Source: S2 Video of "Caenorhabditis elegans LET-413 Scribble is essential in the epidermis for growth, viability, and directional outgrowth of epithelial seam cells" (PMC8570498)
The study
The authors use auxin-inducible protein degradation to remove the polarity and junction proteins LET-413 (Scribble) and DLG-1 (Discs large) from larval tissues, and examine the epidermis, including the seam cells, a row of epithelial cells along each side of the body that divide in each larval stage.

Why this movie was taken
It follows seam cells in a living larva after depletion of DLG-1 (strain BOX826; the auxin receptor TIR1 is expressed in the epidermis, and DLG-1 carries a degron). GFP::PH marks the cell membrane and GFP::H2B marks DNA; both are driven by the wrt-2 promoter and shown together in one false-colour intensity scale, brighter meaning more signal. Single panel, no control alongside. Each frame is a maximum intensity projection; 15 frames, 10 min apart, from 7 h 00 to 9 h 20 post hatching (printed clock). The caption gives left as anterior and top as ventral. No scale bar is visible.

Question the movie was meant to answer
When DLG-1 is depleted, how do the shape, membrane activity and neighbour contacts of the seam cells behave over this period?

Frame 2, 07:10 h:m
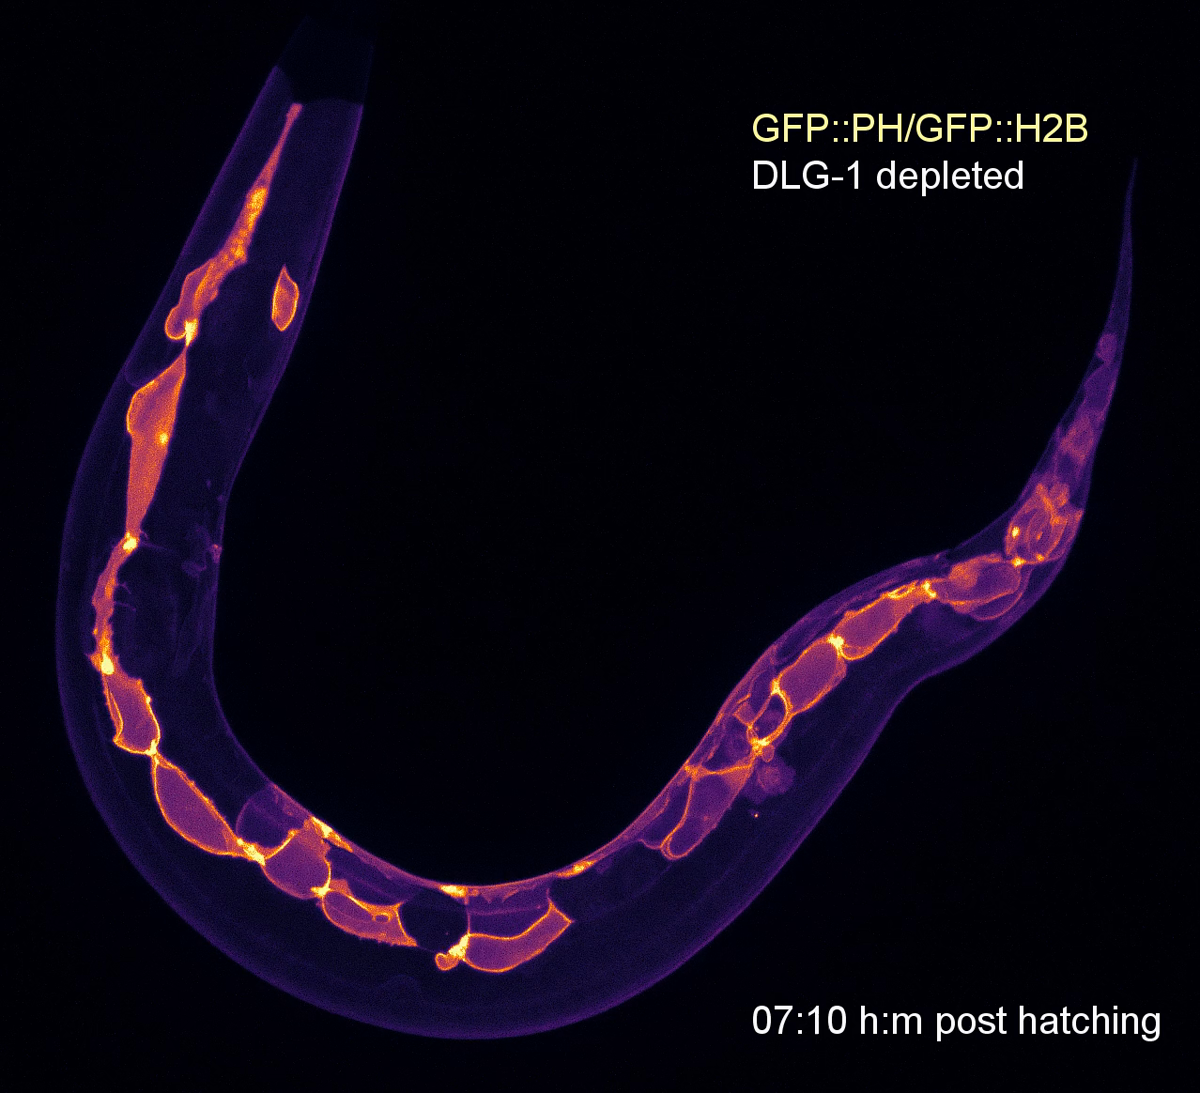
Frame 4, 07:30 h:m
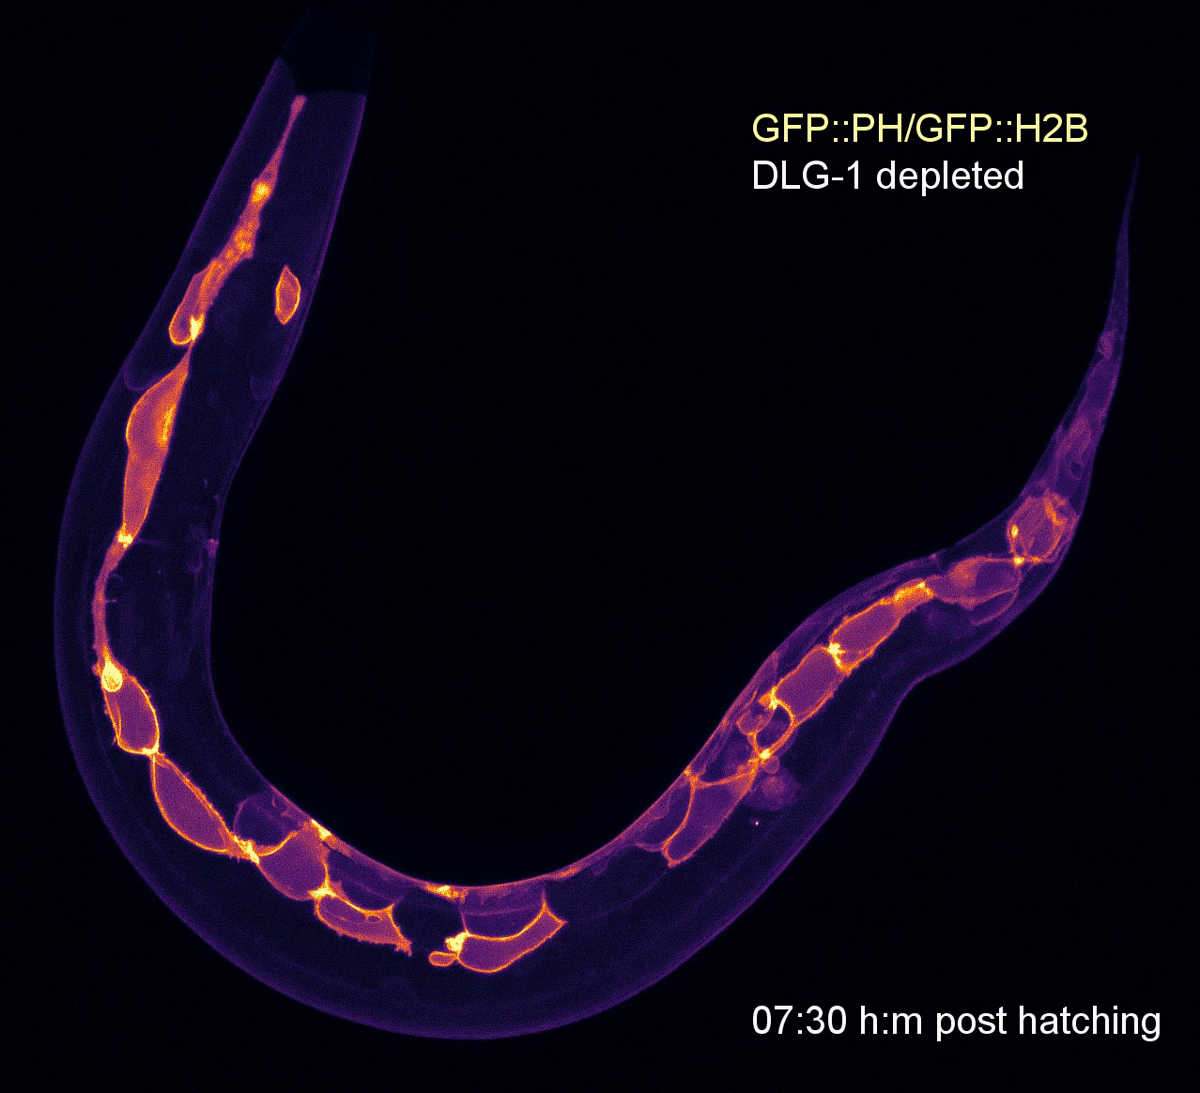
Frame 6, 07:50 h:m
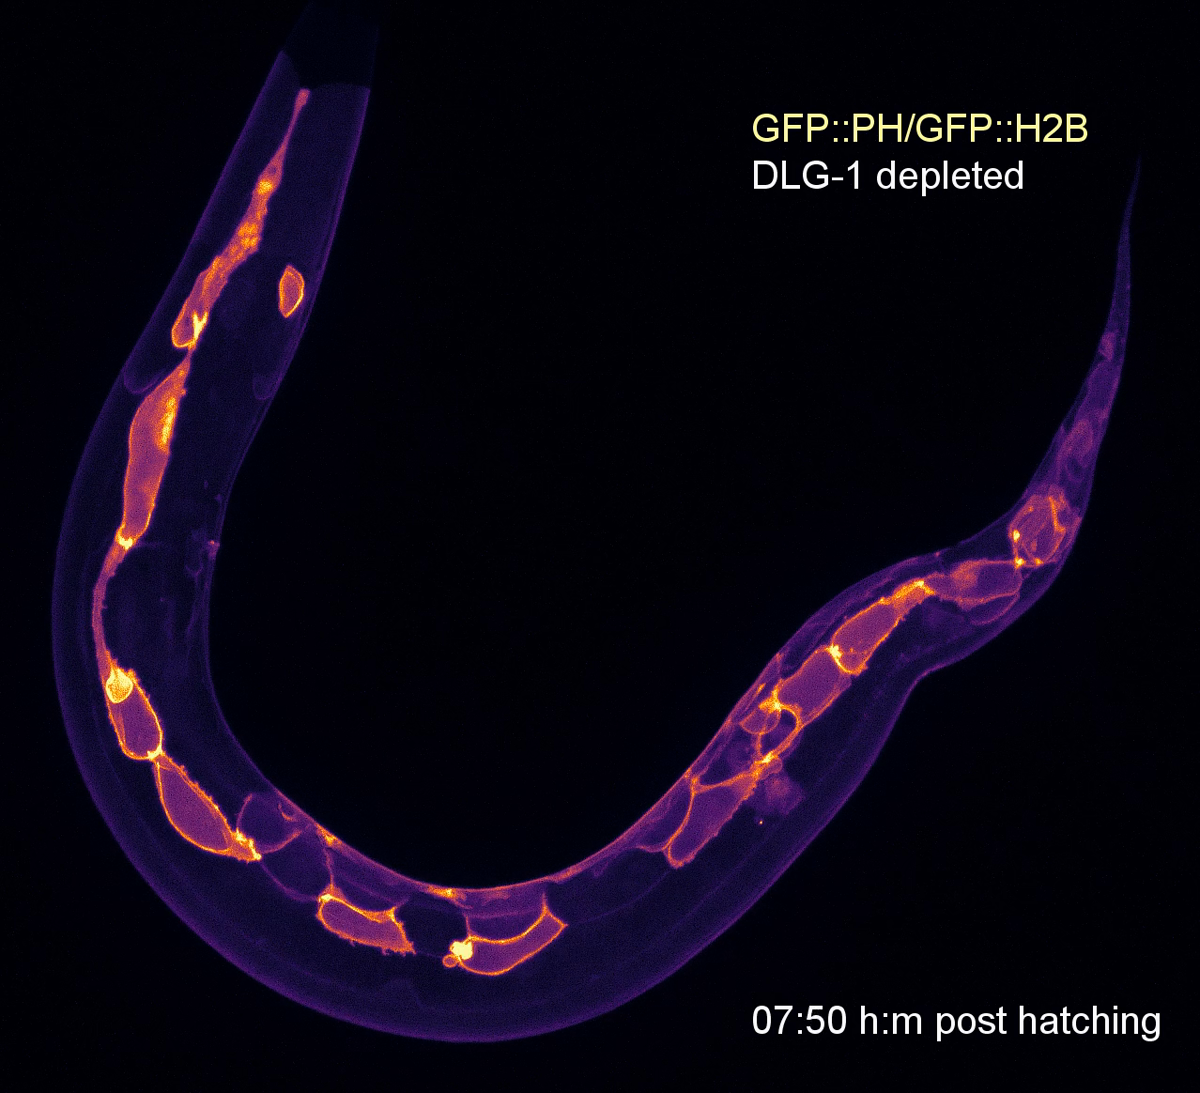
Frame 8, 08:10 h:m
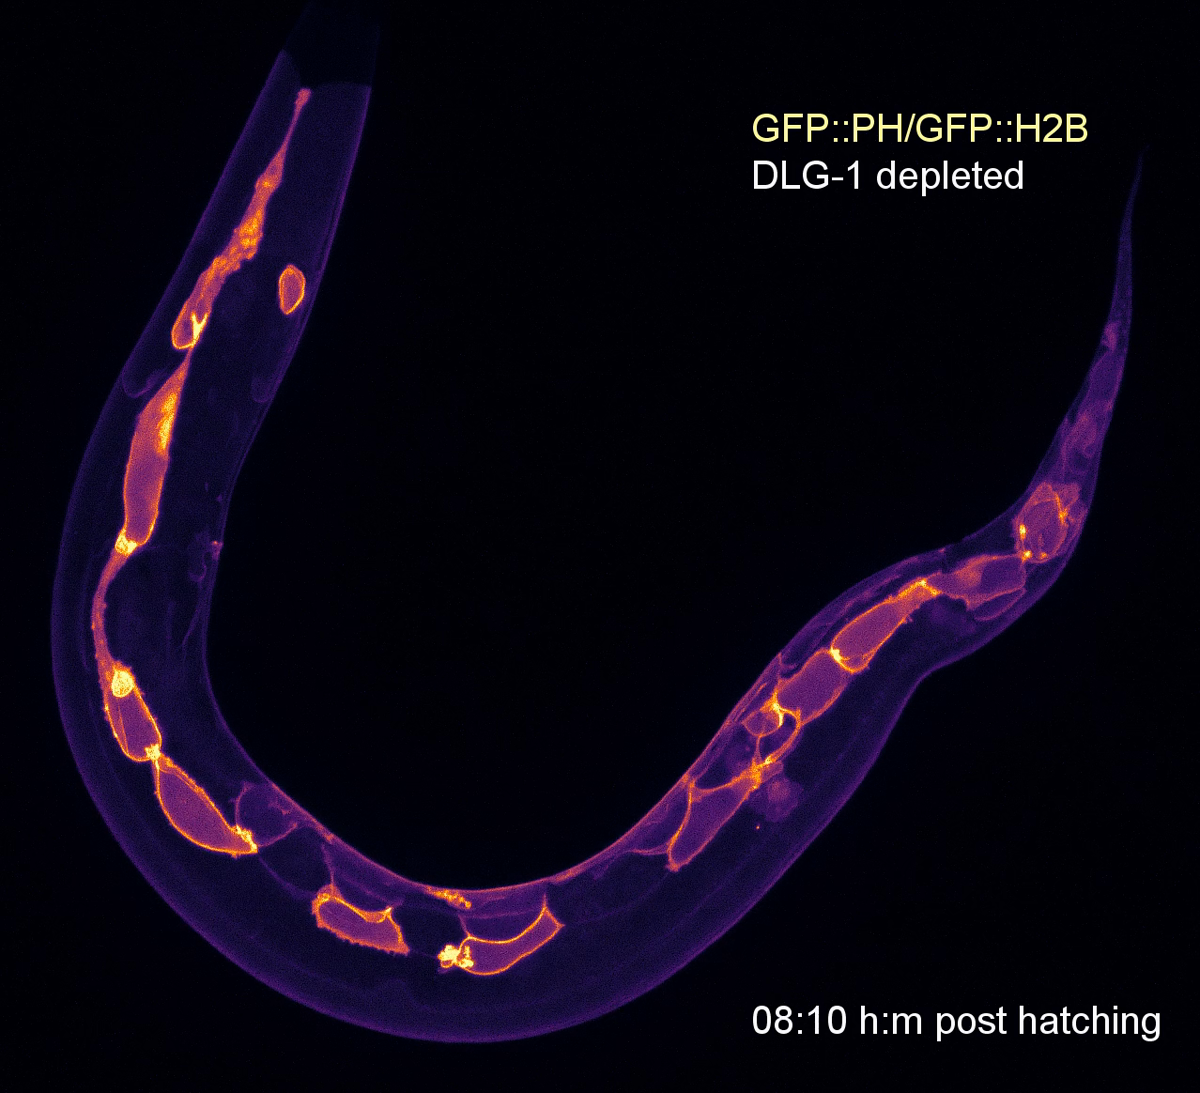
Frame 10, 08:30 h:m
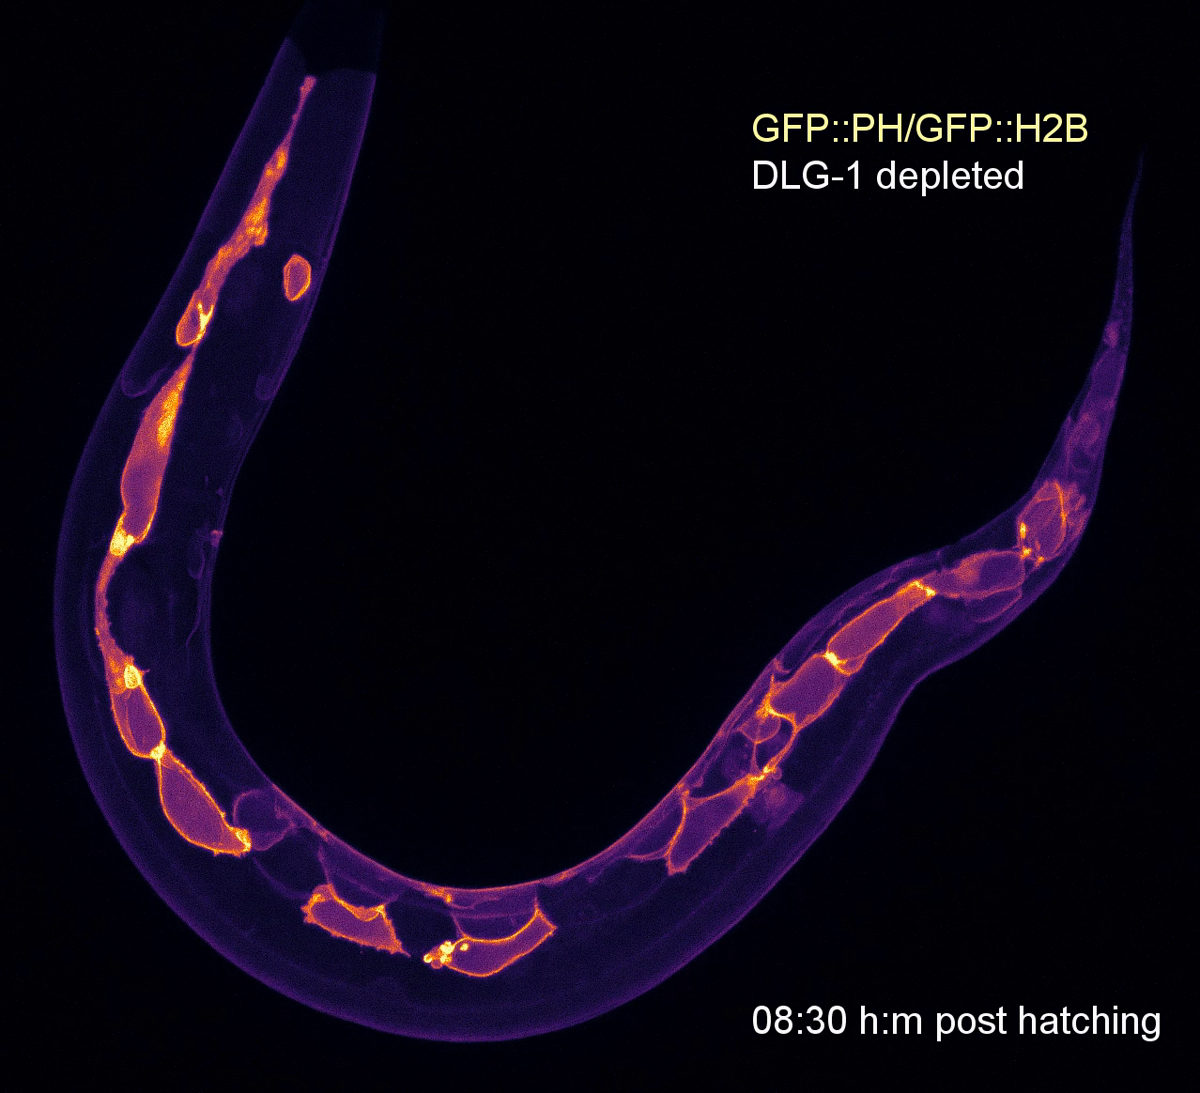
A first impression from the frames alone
A closed, bulb-shaped membrane pocket forms at a seam-seam contact, lasts about an hour, then collapses into a streak. Seen: the tapered contact becomes a compact knot (7:10), then a sharply rimmed bulb lying within the outline of the posterior partner (7:30-8:00). It shrinks to a pointed patch (8:50), a small ring (9:10) and an edge streak (9:20), while the thin cell's end spreads alongside. Inference: the tip of the thin cell may invaginate into its partner as a peg in a socket, or be partly engulfed, and later resolve by sliding or internalisation. A failure to convert tip contact into a flat junction would fit loss of a junction scaffold. The notes describe stacking, but the closed outline and long life suggest a distinct structure.

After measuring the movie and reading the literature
A membrane bulb grows where two cells meet
In one worm larva lacking most of the junction protein DLG-1, a bright round patch of membrane swelled and then shrank over about two hours where two neighbouring skin cells touch, and it looks most like the membrane blebs the authors already report, since similar round blebs form in the same animal at a cell tip that has no visible neighbour contact.

The tests that would settle what this structure is cannot be run on this movie. It is a single-colour maximum projection of one animal, with no depth, no junction marker and no matched control. What follows concerns 1 bulb at 1 contact.

After each larval division, seam cells reach toward their neighbours and rebuild contacts. The paper shows that this fails when LET-413 or DLG-1 is depleted. The first reader saw a closed membrane bulb at one remaining contact and suggested that one cell's tip invaginates into the next.

The bulb is real. It is absent at 7:00, peaks at 758 px at 7:50 and falls to 86 px at 9:20, with the same course at three thresholds. Signal falls about 4% and frame-to-frame drift is at most 2.5 px. It is a filled disc rather than an empty pocket, and it shrinks steadily. Its life as a compact shape is 30-80 min depending on threshold. From 8:20 a curved-edged sheet appears beside it; I infer that the sheet belongs to the thin cell.

Is it distinct from ordinary blebbing? The evidence now leans against that. Of 14 bright sites followed for three or more frames, 4 become compact by the same rule, 2 do so for four or more frames, and only this bulb exceeds 500 px. One of the four is a cell tip with no visible neighbour contact. It produces many small round blebs, and at 8:00 shows a filled bright disc within its own outline. A disc inside an outline therefore does not require a partner's tip. The undepleted movie S1 also has a bright rounded patch at 1 of 3 visible contacts for about 40 min, although it does not swell and shrink.

The paper partly covers this. It reports small blebs after DLG-1 depletion, in 5/6 animals, and cites this movie. The response to reviewers calls them membrane-enveloped blebs in the seam cells. S5 Fig, the other DLG-1-depletion figure, has no membrane marker and no such bulb. A bulb at a contact, with its time course, is not described in what I read. The nearest other paper opened, on pal-1 mutants, describes seam cells overlapping because they are misplaced.

My reading is a large bleb or membrane fold lying at a contact (about 55%), then stacked overlap of two cells (25%), then a true peg in a socket (12%). Whether loss of DLG-1 causes it is untested. Two-colour mosaic membranes viewed in cross-section, with matched undepleted larvae, would decide.

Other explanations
1) Two-cell overlap, with the ends of both cells closely stacked, later sliding (about 25%). For: a curved-edged sheet spreads beside the bulb as it shrinks; a patch at the thin cell's other end passes the rule in frames 8-11 and grows (index >200 area 110-156 px in frames 1-7, 470 in frame 15); control S1 has a bright patch ending in a sharp step at one contact (about 400 to 166). Against: a maximum projection does not add sheets in different planes, so plain overlap need not brighten.
2) Peg-in-socket invagination or partial engulfment of the thin cell's tip (about 12%). For: rounded outline within the posterior cell, neck toward the thin cell. Against: filled with no double rim resolved; the free tip makes a disc within its outline without a partner.
3) Bleaching, focus, saturation or splicing (under 3%): area changes more than eightfold while signal falls 4%.
4) A labelled nucleus (about 2%): it starts as a small knot with a neck and shrinks to a streak.

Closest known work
PMC8570498 (source, opened): nearest. Same movie and condition, membrane-enveloped blebs reported. Left as new: one large bleb-like bulb at a cell contact, and its measured time course.
PMC7181193 (opened, passages around search words): 'seam cell overlap' in pal-1 L1 larvae. Same: seam cells share a position along the axis. Differs: arises from misplaced cells in the embryo; no membrane bulb in the passages read.
PMC10173786 (abstract only): lamellipodia-like protrusions at junctions of cultured MDCK cells.
PMC9816111 (abstract only): cell-in-cell structures in Pals1-mutant mouse cortex; a loose analogue of engulfment.
PMC12860123 (abstract only): engorged pericyte-endothelial connections; a loose analogue of peg-and-socket.

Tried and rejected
My first drift test returned zero for every pair because the fixed printed text dominated. It was repeated with the text masked and a known-shift control.
I first ranked two-cell overlap at about 60%; the free-tip blebs, which I had not examined closely, lowered this.
Measurements against a distinct contact structure: the free tip passes the same shape rule; so do the thin cell's other end (frames 8-11) and the lens contact (frames 9 and 12); S1 has a long-lived bright patch without depletion.
Measurements against a general contact effect: most sites (10 of 14) never pass; the head fork stays at 145-219 px and the tail contact falls from 348 to 140 px (>200). The lens contact is noisy in its fixed window (272 to 515 px at >170), so I do not treat it as a growing bulb.
Measurement against a firm lifetime: shape-rule duration varies with threshold.
S1 was compared by shape only because its display and microscope differ.

